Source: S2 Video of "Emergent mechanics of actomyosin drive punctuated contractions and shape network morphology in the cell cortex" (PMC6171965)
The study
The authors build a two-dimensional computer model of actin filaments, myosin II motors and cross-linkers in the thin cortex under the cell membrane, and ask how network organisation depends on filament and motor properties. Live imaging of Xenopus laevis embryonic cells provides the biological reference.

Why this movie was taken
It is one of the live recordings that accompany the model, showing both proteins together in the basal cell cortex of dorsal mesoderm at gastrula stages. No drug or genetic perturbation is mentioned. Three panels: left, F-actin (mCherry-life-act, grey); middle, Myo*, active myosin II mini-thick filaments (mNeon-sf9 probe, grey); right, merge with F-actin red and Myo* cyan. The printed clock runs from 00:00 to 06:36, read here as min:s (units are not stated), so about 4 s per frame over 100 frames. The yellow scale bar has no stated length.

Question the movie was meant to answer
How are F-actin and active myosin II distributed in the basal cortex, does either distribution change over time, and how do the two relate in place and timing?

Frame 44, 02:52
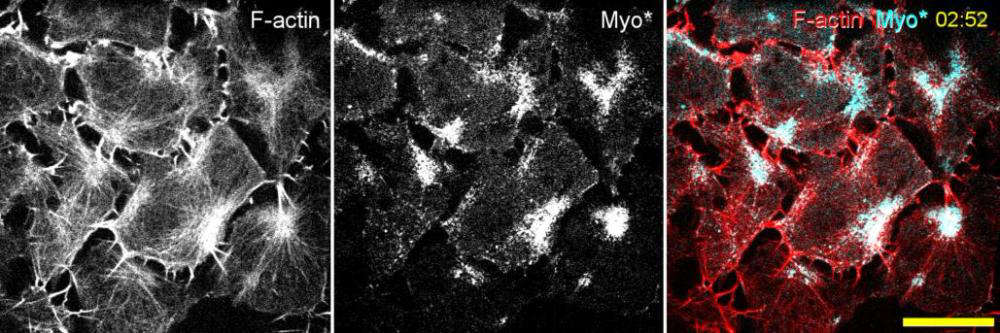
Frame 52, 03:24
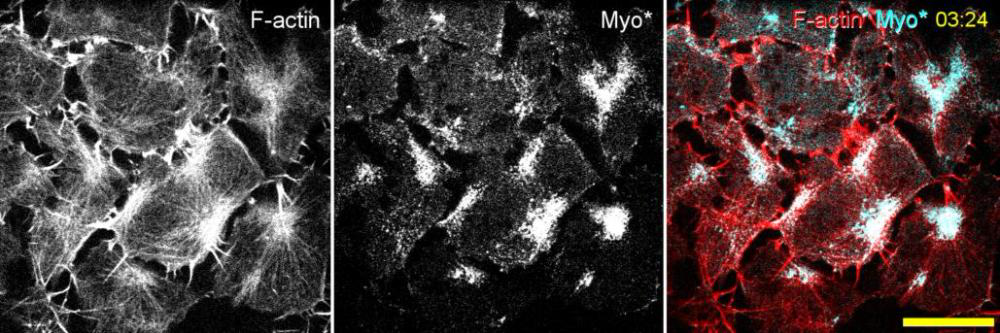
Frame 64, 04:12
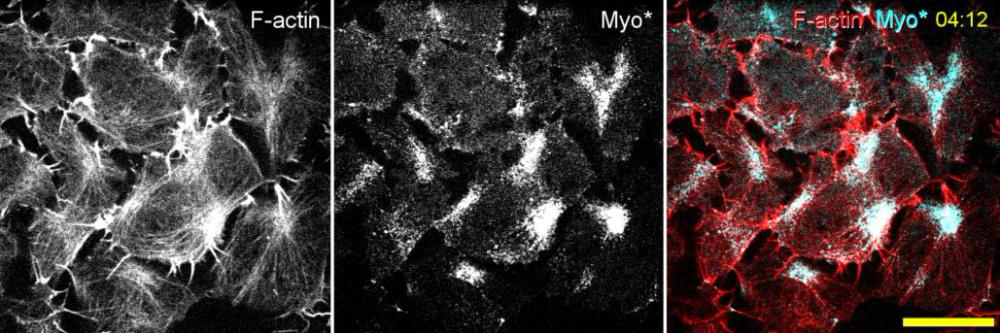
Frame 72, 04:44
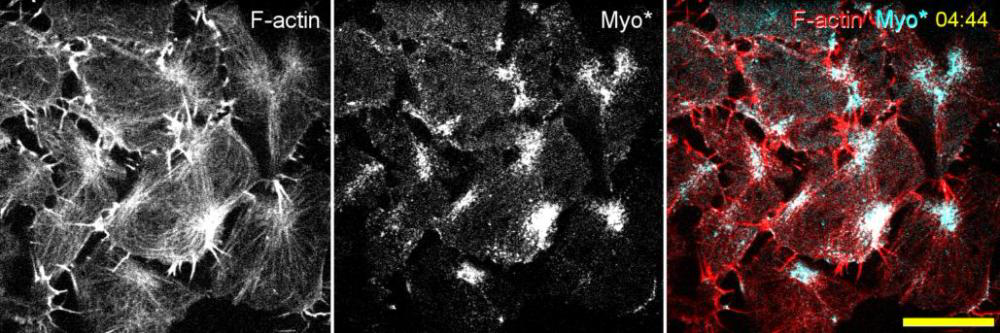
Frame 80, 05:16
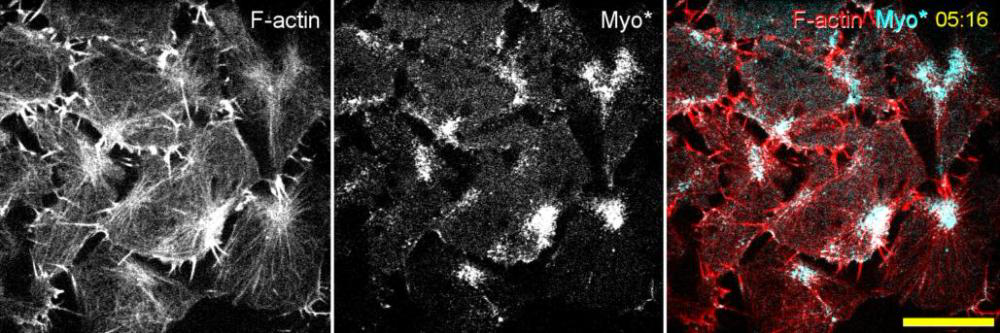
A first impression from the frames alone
Thin residual Myo* strings bridge the quiet interval and sit where the next pulse builds. Seen: as the second pulse dissolves (about 03:00-03:24), this cell does not lose all its motor. A small branched Myo* string with little dense F-actin stays at the lower margin, and a lacy chain of puncta stays at the other margin, both through about 04:12. From 04:28 to 05:16 dense clusters build on or beside these remnants. The notes proposed an unseen activator or scaffold for recurrence; here a candidate is visible. Inference: surviving mini-filament assemblies could capture new actin and motor, so site memory would be structural. Counter-evidence: the large central cell's upper-margin site refilled by 06:36 after only sparse puncta, so remnants may not be required, or they may simply mark persistent RhoA activity.

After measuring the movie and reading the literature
Leftover motor strings linger between contractions
In one film of frog embryo cells, small strings of the motor myosin stay at the cell margin between two contractions, and new myosin gathered closer to such leftovers than chance in four of six quiet intervals, but whether the leftovers cause this is untested.

No test of cause is possible here: there is no RhoA sensor, no bleaching of remnants and no second embryo. What follows is persistence and position in one movie.

The dorsal mesoderm cells pulse: F-actin gathers at a patch of basal cortex, active myosin II follows, and both fall. Do thin strings of motor survive the quiet interval, and does the next pulse form on them?

Both strings named by the first reader are real (2 of 2). At the lower margin bright Myo* area falls from 735 to 341 px and stops there; at the other margin from 1375 to 489 px, while an interior box holds 1-12 px. A branched string and a lacy chain can be followed by eye into the rebuilt clusters. Their pattern still correlates at about 0.6 after 40 s, interior 0.29, though higher contrast and cell edges may add to this. F-actin over the lower string is below its peak but above its surroundings.

I tested position in six quiet intervals (three sites, two cells, two troughs each). New motor lay nearer to remnants than shifted controls in four of six, by each of two analyses that agree on three. With the old footprint and local F-actin allowed for, two of six remain; at the right margin's first trough there was no association.

Local F-actin gain correlated with motor gain in six of six and had the largest coefficient in five of six. But the two windows overlap, so order is not shown, and the point of peak motor gain was nearer to a remnant than to the F-actin-gain peak in five of six. Whole-site traces show motor lagging actin in six of six regions, by 12-28 s. At the lower site's second trough actin turned up 16-40 s before motor, depending on the measure; elsewhere the lead at the trough was 0-20 s.

My reading, held at about even odds, is that the strings are the slow tail of motor loss at recurrent sites where motor returns with actin. Seeding by the strings remains open. The first reader's counter-example is weaker than thought: at its second trough the large cell's site kept faint puncta and the new cluster formed on them.

The source paper outlines this site in Fig 1B and plots the lag and troughs but does not describe the strings. Residual myosin after pulses is known in Drosophila. What is new is the case: basal Xenopus mesoderm, and the position of remnants relative to the next motor gain. The decisive test is to inactivate a remnant and see whether the next motor cluster moves.

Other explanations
1) Structural memory, remnants seed the next cluster (about 25%; may act with the above). For: raw nearness beats shifted controls in 4 of 6 by each of two analyses (lower T1, lower T2, right T2, large-cell T2; a check: lower T1, lower T2, large-cell T1, large-cell T2), the same 3 of 6 in both. Inside the old footprint, pixels near remnants brighten clearly more often than far ones in 4 of 6 (0.48/0.16, 0.49/0.06, 0.45/0.13, 0.72/0.10) but hardly in the two others (0.61/0.56, 0.33/0.27). Peak motor gain is nearer to a remnant than an average cell pixel in 6 of 6. Against: with footprint, F-actin level, F-actin gain and Myo* level included, p<0.05 in only 2 of 6; right T2 remnant pixels themselves lost motor as the surround gained (-44 late). F-actin also tends to recover around remnants, which either reading allows.
2) Site recurrence with no role for remnants (about 13%). For: right T1, footprint beta 0.60, remnant -0.00. Against: footprint beta is 0.07 at lower T2 and -0.16 at large-cell T2.
3) Incomplete, overlapping pulses, so no true quiet interval (about 10%): the lower site keeps nearly half its peak area at T2.
4) Noise, focus or display artefact (about 2%): persistence and the interior box at T2 speak against it.

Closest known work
Nearest opened: PMC4445457 (Xie and Martin), Drosophila pulses scored by myosin persistence across the pulse; ratcheted pulses leave more residual myosin, unratcheted ones on average none. Same: residual myosin after a pulse. Differs: fly apical epithelium, and tied to shape ratcheting. What is left as new: residual strings at the basal cortex of Xenopus mesoderm, and their measured position relative to the next motor gain. PMC6171965 (opened): source, same site, lag plotted, no remnants. PMC5308804 (Beach 2017, not readable; title and its citation for splitting and templated nucleation in PMC7365473 only): possible mechanism. PMC7365473 (opened): theory of minifilament splay, splitting, stacking. PMC6546806 (opened): review, myosin II scaffolds ROCK1 and sustains RhoA at junctions. PMC7043108 (opened): review of pulsing incl. Xenopus mesoderm; no site memory in passages read. PMC8553573 (opened): Xenopus mesoderm F-actin at 4 min intervals, too slow. PMC9000090, PMC4759631: abstracts only.

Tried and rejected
Withdrawn from my first version: 'motor led actin at right T2 (68 against 79)' in a check. F-actin there peaks at frame 72, so half-frame 79 lies on its fall and is a fault of the measure; a check values put F-actin half-rise near frame 63 and Myo* near 65. The fall1 half-frames for F-actin (25 and 20, both after its minimum at 17 and 11) fail in the same way. Also withdrawn: that motor follows actin more closely than it follows remnants; the peak positions in a check do not support it. Dropped as evidence: stepwise adjacency (74-92% within 3 px, chance 7-27%), since the quiet interior gives 69% (chance 3%). The large-cell upper site as growth without remnants is not upheld at T2: faint puncta, 13-18 px above 100, and peak motor gain on them; T1 there is ambiguous (p 0.56 in a check, 0.001 in a check, with different thresholds and frames). P values are indicative only: hand-chosen boxes and frames, dependent pixels, six intervals, no correction for multiple testing. First null script failed on an empty window, redone; positive control, future cluster as seed, beta 0.61-0.91.

